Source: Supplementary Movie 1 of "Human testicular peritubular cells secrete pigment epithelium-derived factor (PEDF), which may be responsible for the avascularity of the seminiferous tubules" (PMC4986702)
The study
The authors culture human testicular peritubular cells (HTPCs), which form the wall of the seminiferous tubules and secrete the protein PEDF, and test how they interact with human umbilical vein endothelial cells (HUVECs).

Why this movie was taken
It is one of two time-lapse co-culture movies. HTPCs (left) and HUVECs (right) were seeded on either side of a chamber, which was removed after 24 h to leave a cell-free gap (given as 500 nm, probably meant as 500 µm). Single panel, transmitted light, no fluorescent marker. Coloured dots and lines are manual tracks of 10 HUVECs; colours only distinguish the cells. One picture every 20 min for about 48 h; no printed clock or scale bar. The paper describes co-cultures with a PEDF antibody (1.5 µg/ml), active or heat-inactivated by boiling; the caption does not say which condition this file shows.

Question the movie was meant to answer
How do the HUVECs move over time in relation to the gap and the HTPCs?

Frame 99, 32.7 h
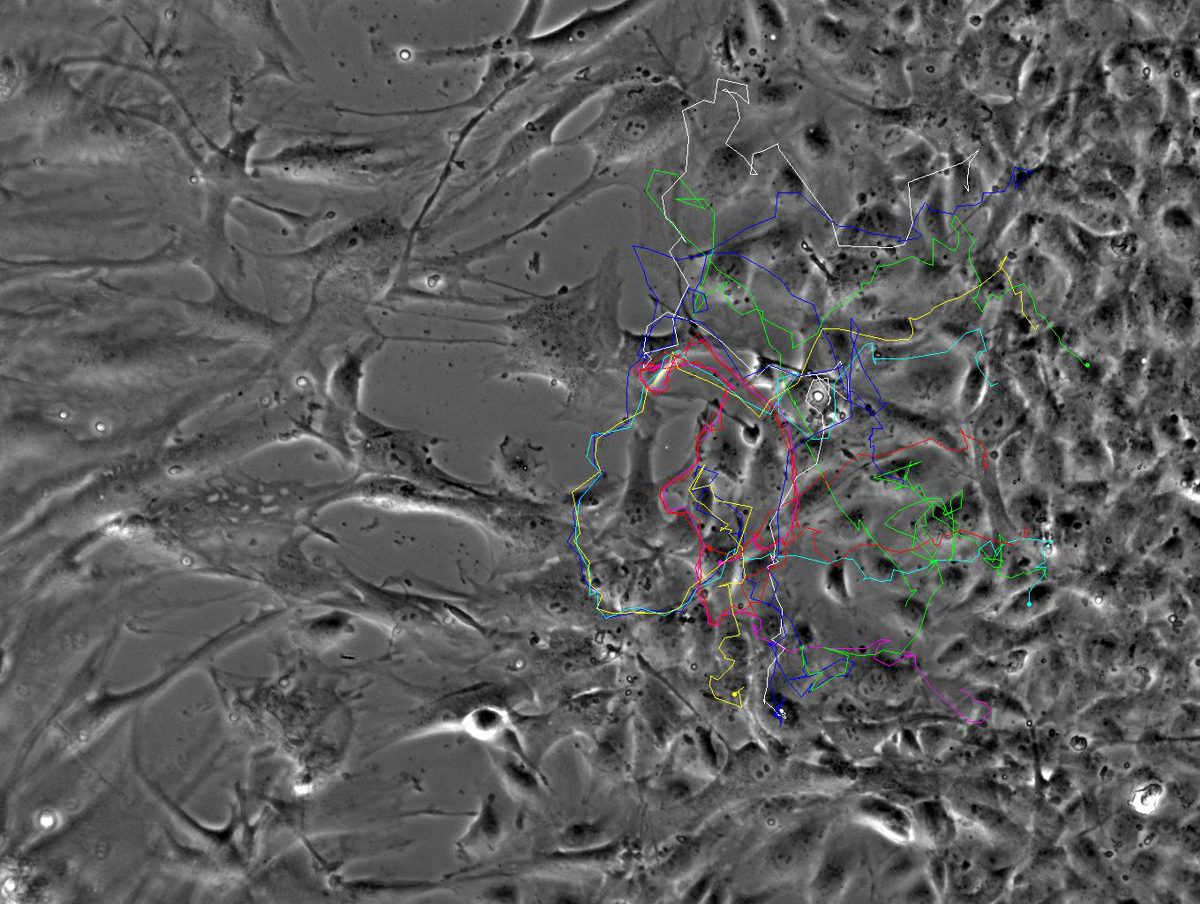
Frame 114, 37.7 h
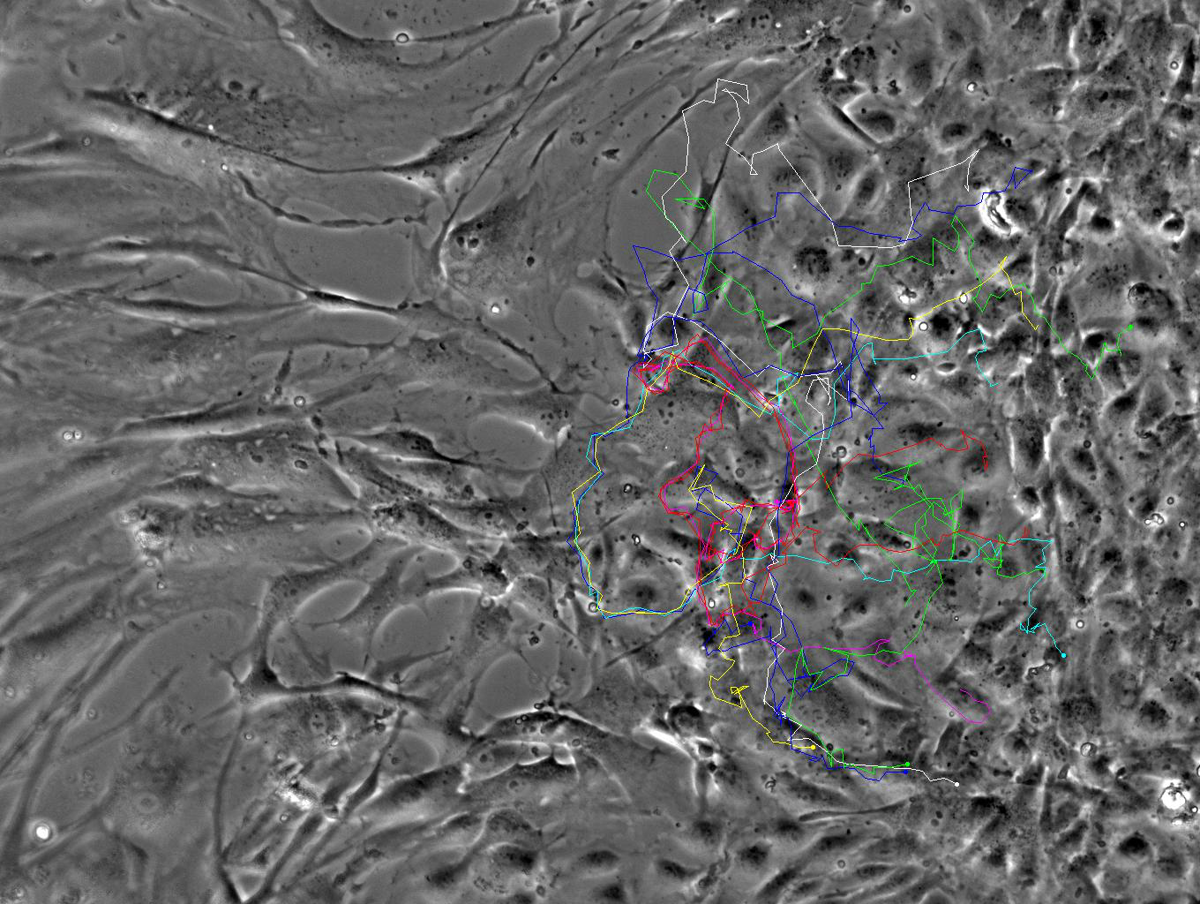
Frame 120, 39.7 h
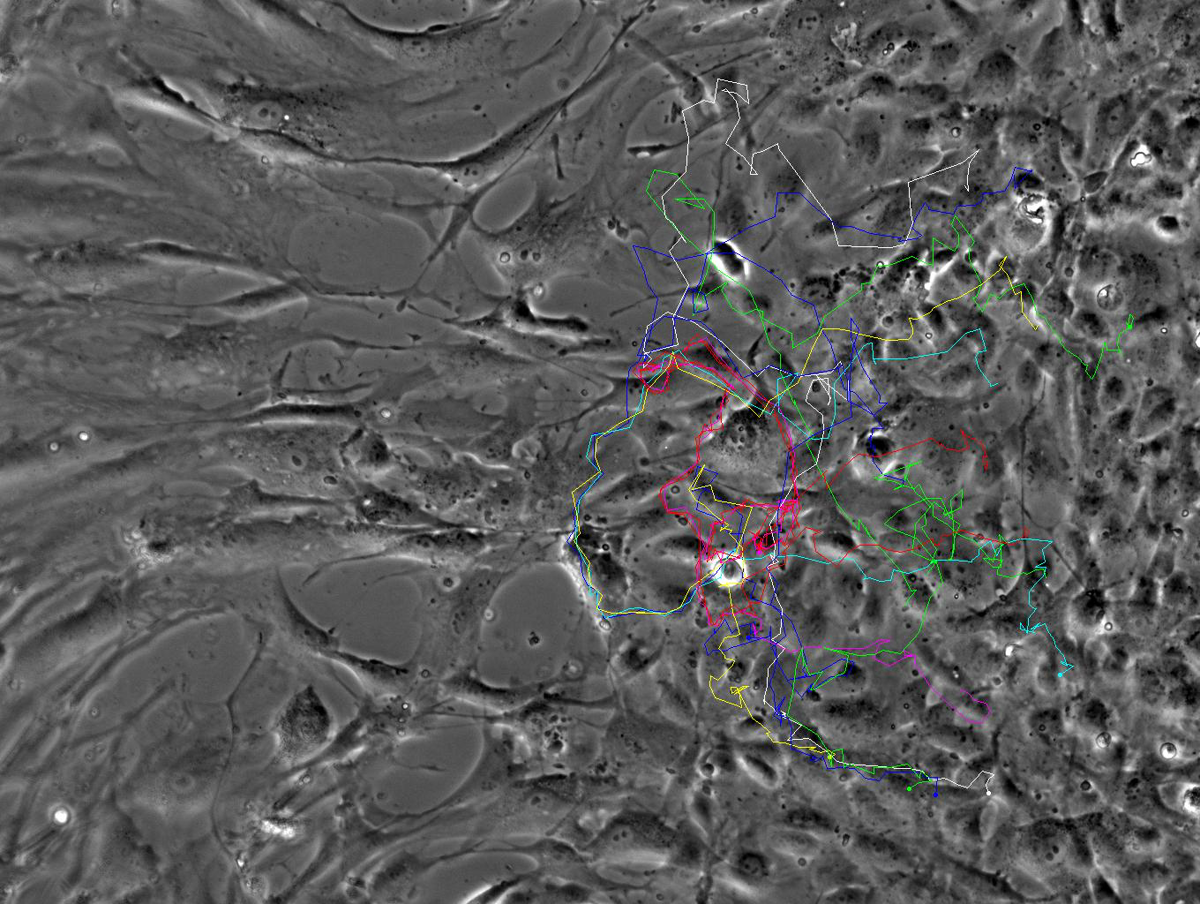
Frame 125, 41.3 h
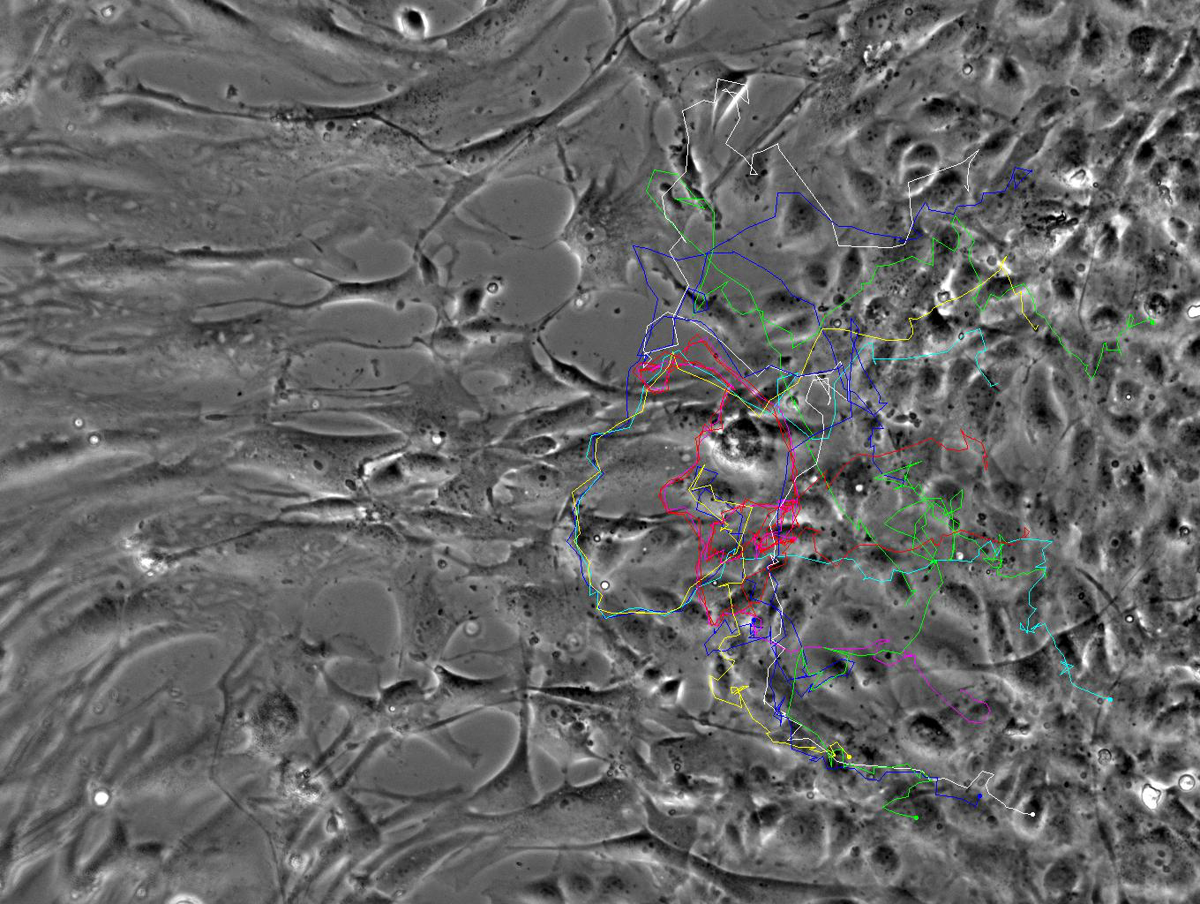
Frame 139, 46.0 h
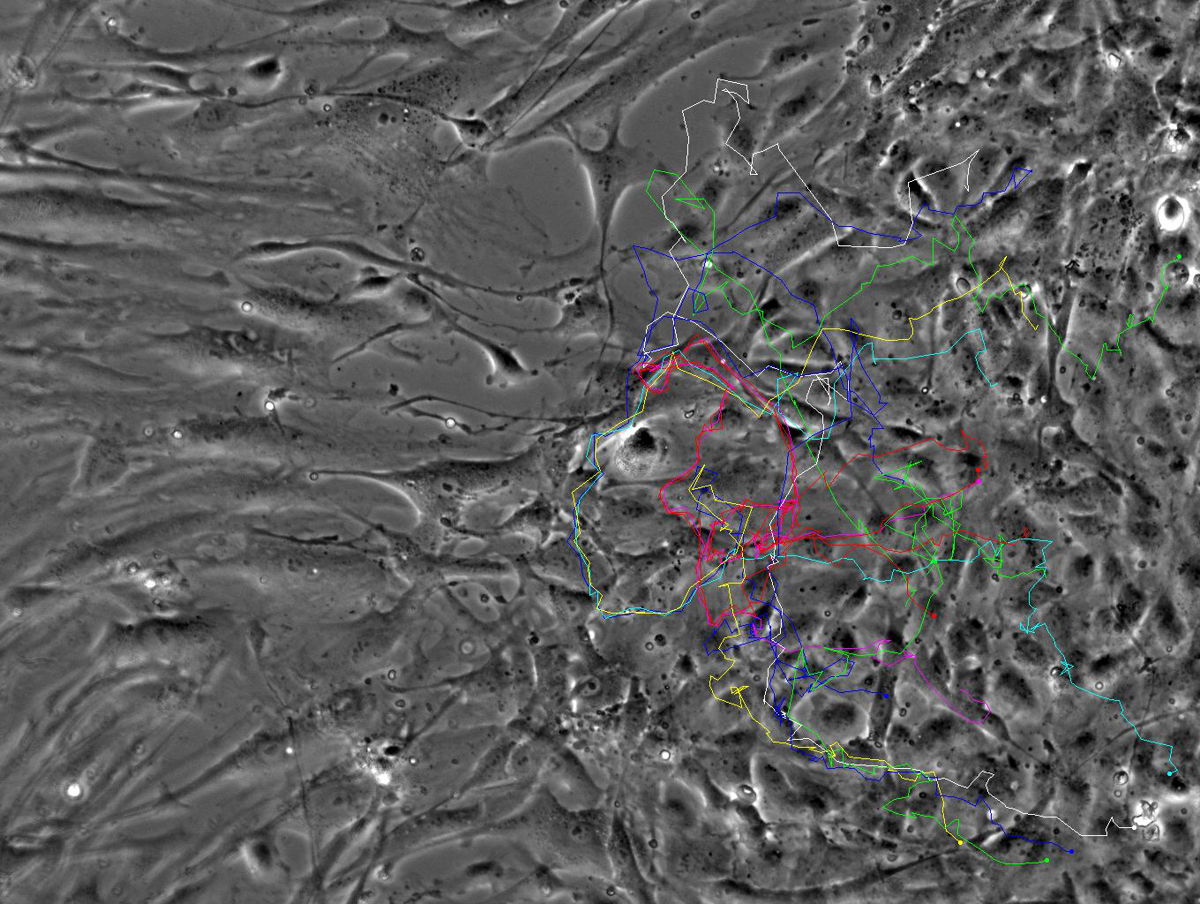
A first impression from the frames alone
Long, slender and sometimes branched cells appear deep within the HUVEC sheet. At 32.7-35.3 h narrow spindle profiles line up parallel to the former front among flat polygonal HUVECs. At 46.0-48.0 h dark branched processes spanning several cell lengths lie deep in the sheet, including a star-like cell at 48.0 h (seen). The notes do not explain these shapes. They could be HTPCs that crept over or under the HUVECs like mural cells, HUVECs in endothelial-to-mesenchymal change, early endothelial cords, or HUVECs stretched by the sheet flow (inference). HTPC infiltration would mean the boundary is not a barrier in both directions.

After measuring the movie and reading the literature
One testis wall cell entered the endothelial sheet
Slender cells are visible inside the endothelial sheet, and one large granular cell beside them (the only one of three shapes traced back that came from the other side) can be followed from the testicular peritubular layer into the sheet, while the most striking late slender process seems to arise locally.

No label, z-stack or endothelium-only control exists for this movie, so cell identity below rests on following shapes.

The question was whether the long, slender cells seen late in the endothelial sheet are peritubular cells that crept in, altered endothelial cells, cords, or ordinary stretched cells. The shapes are real. Between 28 and 35 h narrow profiles run along a band in the lower part of the sheet, and over the last two hours a dark process about 300 px long, roughly 260 um on the nominal gap, grows among flat cells. Registration shows no drift or repeated frames that could produce them. The 'star-like cell' is weaker: it looks like a crossing of a withdrawing spindle with the edge of a large flat cell.

Slenderness alone is not a sign of invasion. Spindle endothelial cells and thin processes lie on the endothelial side at the start and during the open-gap phase, and again in the second movie. Two automatic counts showed no late rise; but one traced cell borders and the other missed the process we can plainly see, so they settle nothing.

I tried to trace three shapes back. One of three, a large granular cell with paired nucleoli beside the slender band, came from the peritubular side. It can be recognised there at 7.7 h, before the layers met, and followed through contact. By 37 h its nucleus is at x about 875, where the endothelial edge had stood at time zero, with endothelial cells on both sides and a long trailing tail. The early path was linked by eye, frames 40 to 112 by template tracking with moderate scores; then the tracker fails.

The second, the conspicuous process at 46-48 h, emerges in about two hours from a short body where no long cell was seen, and the authors' own endothelial track sits on that body. Unless that track had swapped cells, it is an endothelial cell. The third is the star. Endothelial-to-mesenchymal change and cords cannot be excluded without markers, but shapes that rearrange within tens of minutes fit neither well.

The parts of the source paper I read report only repulsion of endothelial cells and plot only their tracks. Entry of mesenchymal cells through endothelium is known elsewhere (abstract). The entering cell moves right while tracked endothelial cells run right beside it; whether it displaces them is untested. This is one cell in one movie; two-colour labelling would decide.

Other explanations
1. HUVECs stretched by flow or crowding. For: spindle HUVECs before contact in both movies; the 46-48 h process grows within about 2 h from a short body where no long cell lay before, and the authors' own blue HUVEC track sits on that body in frames 138-144. Against: about 260 um is very long for a HUVEC; a manual track can swap cells in a crowded field (frames 129-138 are ambiguous). Likely 0.6 for the 46-48 h process, and the default for untraced short spindles.
2. Endothelial-to-mesenchymal change. For: co-culture medium had 10% FCS against 2% in HUVEC culture, and spindle shape is the usual sign. Against: shape changes in tens of minutes and polygons reappear; no markers. Likely 0.05.
3. Early endothelial cords. For: long processes joined at nodes. Against: single-cell, transient, rearranging every 20 min. Likely 0.05.
4. Folds, overlaps or cell borders, including the 'star'. For: the star is a crossing of a spindle and a flat cell's edge. Against: the other processes have bodies and tails that move. Likely 0.5 for the star only.
5. Imaging or overlay artefact: drift, repeats and overlay checked, none found to explain the shapes.

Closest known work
Nearest paper opened: PMC4986702 (source): same cells and movie; reports HUVEC repulsion, nothing found on HTPC entry. What is left as new is only that one HTPC-side cell can be followed into the HUVEC sheet. Not opened, search abstracts only: PMC10794701, Wharton's jelly stromal cells cross umbilical endothelial barriers and act pericyte-like; same idea of mesenchymal cells passing an endothelial layer, different cells and assay. PMC9259860 and PMC6869467, induced endothelial-to-mesenchymal change; similar shape, but chemically induced. PMC7757824, model of two different monolayers colliding in an antagonistic migration assay; similar geometry, not these cells. A search on HTPCs with endothelial cells gave only the source as a direct match. With no rival paper opened, novelty is judged conservatively.

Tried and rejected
Ridge-skeleton counts: follow cell borders, unspecific. First oriented-line script returned no output. Faster line detector: fewer hits late than early, which goes against a late rise, but it misses the obvious frame-145 process at its lowest threshold, so it is not used as evidence of absence. Colour-dot extraction: confused by overlapping overlay lines; used only for approximate dot positions. Template tracking beyond frame 113: loses the nucleus, discarded. Not done: tracking HTPCs in movie 2, tracking further HTPCs in the main movie, velocity correlation between the HTPC and its HUVEC neighbours.

